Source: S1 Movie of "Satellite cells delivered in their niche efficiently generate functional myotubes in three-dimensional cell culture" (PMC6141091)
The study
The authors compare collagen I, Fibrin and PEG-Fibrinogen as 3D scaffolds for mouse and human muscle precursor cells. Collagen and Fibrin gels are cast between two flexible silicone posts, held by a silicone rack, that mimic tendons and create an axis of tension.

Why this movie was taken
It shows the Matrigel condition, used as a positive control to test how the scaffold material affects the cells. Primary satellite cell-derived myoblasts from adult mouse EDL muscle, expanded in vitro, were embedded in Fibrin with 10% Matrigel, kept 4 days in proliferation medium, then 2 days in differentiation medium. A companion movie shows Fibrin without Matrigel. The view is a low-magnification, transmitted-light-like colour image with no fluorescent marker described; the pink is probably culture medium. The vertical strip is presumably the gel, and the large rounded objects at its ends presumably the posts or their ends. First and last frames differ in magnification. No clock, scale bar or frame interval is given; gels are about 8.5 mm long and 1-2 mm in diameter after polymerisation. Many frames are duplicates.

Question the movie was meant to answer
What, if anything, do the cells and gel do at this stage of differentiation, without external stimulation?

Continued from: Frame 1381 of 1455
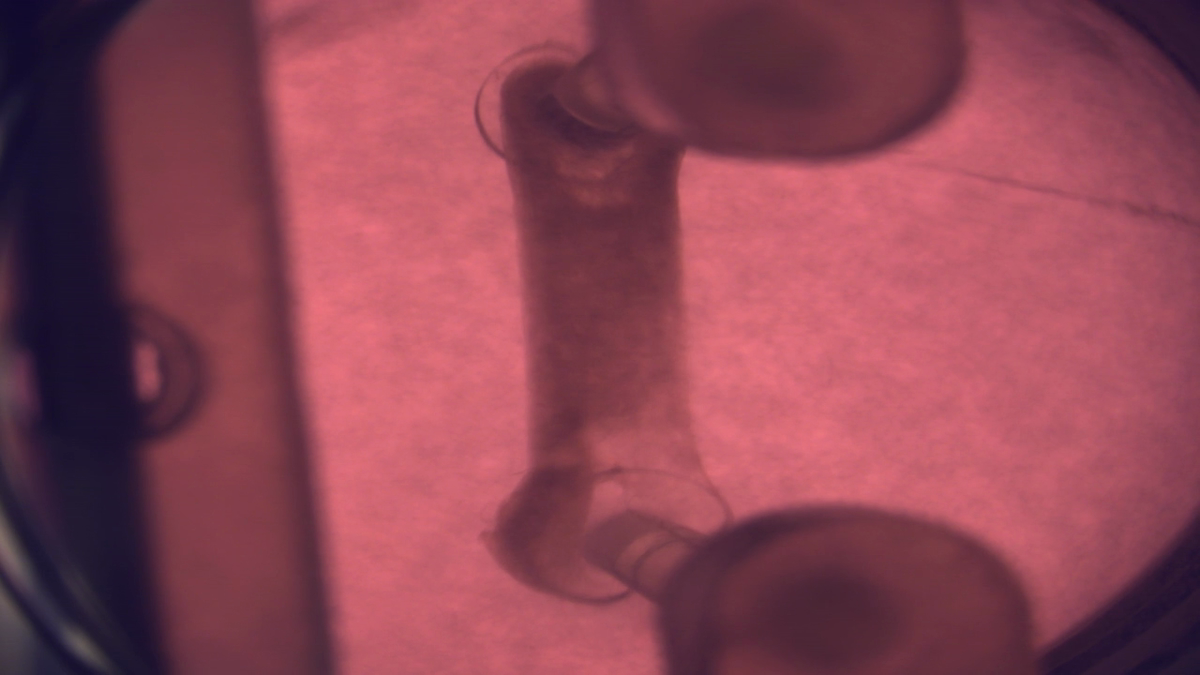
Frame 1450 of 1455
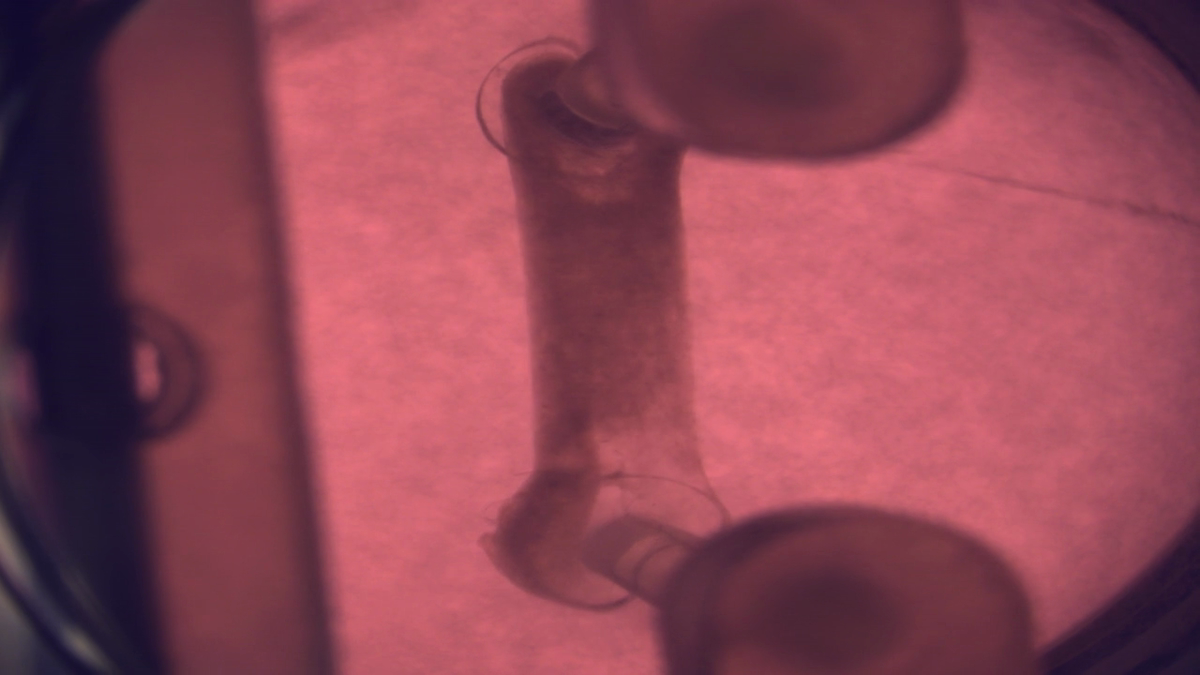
The engineered muscle contracts as strongly as at any time in this wider view. The two end caps and the tissue wrapped beneath them spread apart and draw together repeatedly, over a range of about two and a half percent, while the rack and post bases stay still. The biggest single change, near frame 1396, is a release: after several moments in a shortened state, the ends spring apart by about two percent within three frames, then draw partly together again.

A run of overlapping contractions that ends abruptly would give this. While myotubes keep firing, tension stays high and the posts stay bent; when they fall silent together, calcium is cleared and the stored elastic energy of silicone and matrix throws the ends outward.

Such synchrony implies that many myotubes have fused and become contractile, though fusion and sarcomeres are not visible. The tissue tends to look sharper when long, so the bending posts probably also carry it slightly in depth. This movie alone cannot show that Matrigel caused the activity.

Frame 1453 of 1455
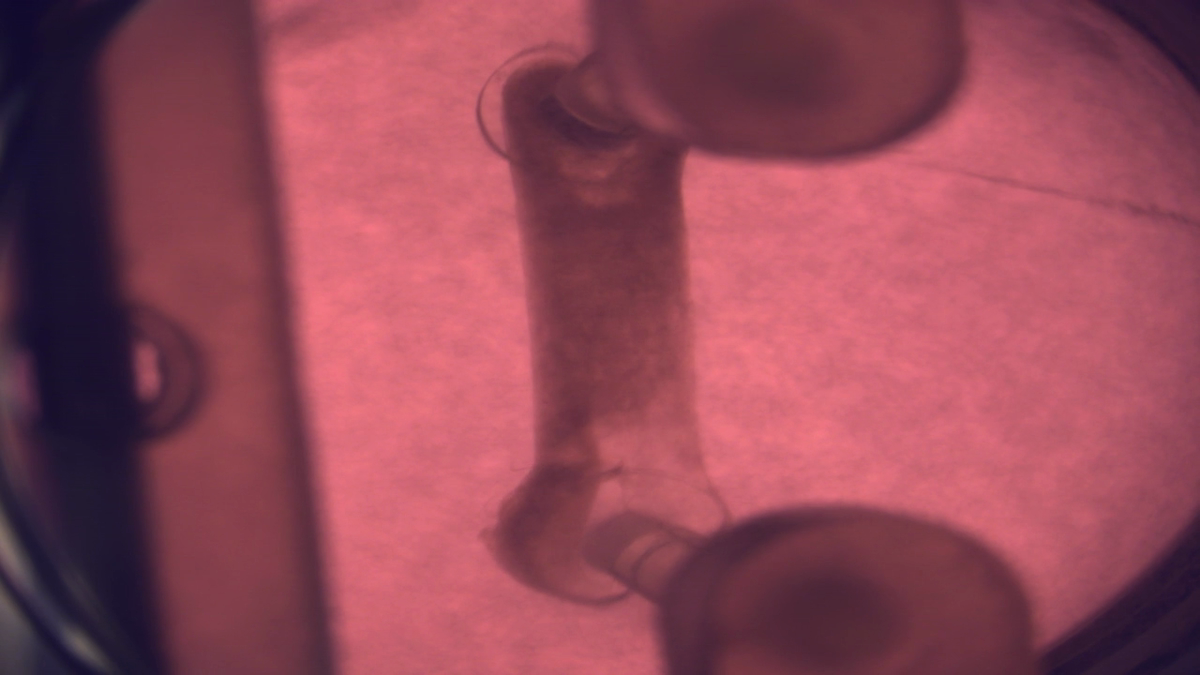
The engineered muscle shortens again along its axis, and it does so fast. Within three frames, the looped tissue and cap outline at the lower post move up while those at the upper post move down, bringing the ends closer by about one and a half percent. The rack and both post bases stay still, so neither drift nor a magnification change explains this.

This is one more contraction in a long series and matches the others in direction and speed. Myotubes firing together, with calcium released onto working actomyosin, would bend both flexible posts inward this quickly; matrix creep or slow traction by unfused cells would not. The tissue is therefore still active when the movie ends.

Its edges are too soft to measure thickening in a single contraction. The tissue blurs a little as it shortens, so the bending posts may also carry it in depth. Moving medium is unlikely, because it would have to push the two ends toward each other.

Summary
Myoblasts embedded in fibrin with Matrigel pull on the matrix and compact it, and the flexible posts resist, creating tension that guides alignment and, typically, fusion into myotubes. In this movie the tissue is a coherent band looped around both posts, light-blocking along its rack-facing side and thinning to a translucent sheet near the lower post. It contracts spontaneously from the first frames. In frames 1 to about 466, wherever the view is steady, the two ends repeatedly draw together and part by one to three percent while rack and post bases stay fixed. The tissue then springs back to its longest state and rests from about frame 469 to 742, broken by isolated twitches near frames 514, 628, 649–652 and 727. From about frame 745 to the end, contractions are repeated and irregular, typically about two percent, with single changes complete within three frames. The band is about one percent wider when short, as a muscle of constant volume should be. Magnification, focus and dish movements occur between these spells and were not counted. Fusion, sarcomeres and calcium release were not visible.

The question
Largely answered. Without described stimulation, the tissue contracts by itself, strongly enough to bend both silicone posts. The two post tips move in opposite directions with their bases still, which drift, magnification, sway of the medium or slow matrix creep do not explain. Myotubes firing in loosely synchronised groups are the best explanation; occasional spontaneous contractions bending posts are known from printed human muscle in Matrigel, there after about a week of differentiation (PMC8516940). In the companion movie of fibrin without Matrigel, the same measurement in a steady wide view finds length changes of only about 0.05 percent, and steady close views are also still. This fits a Matrigel effect, but it is one gel of each kind here, the companion tissue is packed differently, and Matrigel may act through cell survival, fusion or maturation. Force, speed and rate cannot be given without post stiffness, a scale and the frame interval.

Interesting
First, activity comes in long bouts separated by a silence with single twitches. Myotubes might enter and leave firing states together, through shared ionic conditions, stretch or loose coupling. I am confident of the pattern, not of its cause; changes of view fell within the silence, so a disturbance is possible. Timed imaging with a calcium reporter, with tetrodotoxin or a myosin inhibitor, in undisturbed medium would test this.

Second, in frames 256–466 the tissue stays mostly one to two percent shorter than in the following rest, so relaxation was incomplete. Summed twitches or groups firing in turn could hold this tension. Confidence is moderate for the first statement and low for the mechanism. Calcium imaging of many myotubes alongside post deflection would separate them.

Third, compaction is uneven, and the band swings sideways in no fixed relation to its shortening. Off-centre pull by different myotube groups, or posts bending in depth, could explain the swing. Confidence is low. Staining nuclei and myosin in whole gels and tracking post tips in three dimensions would show which.

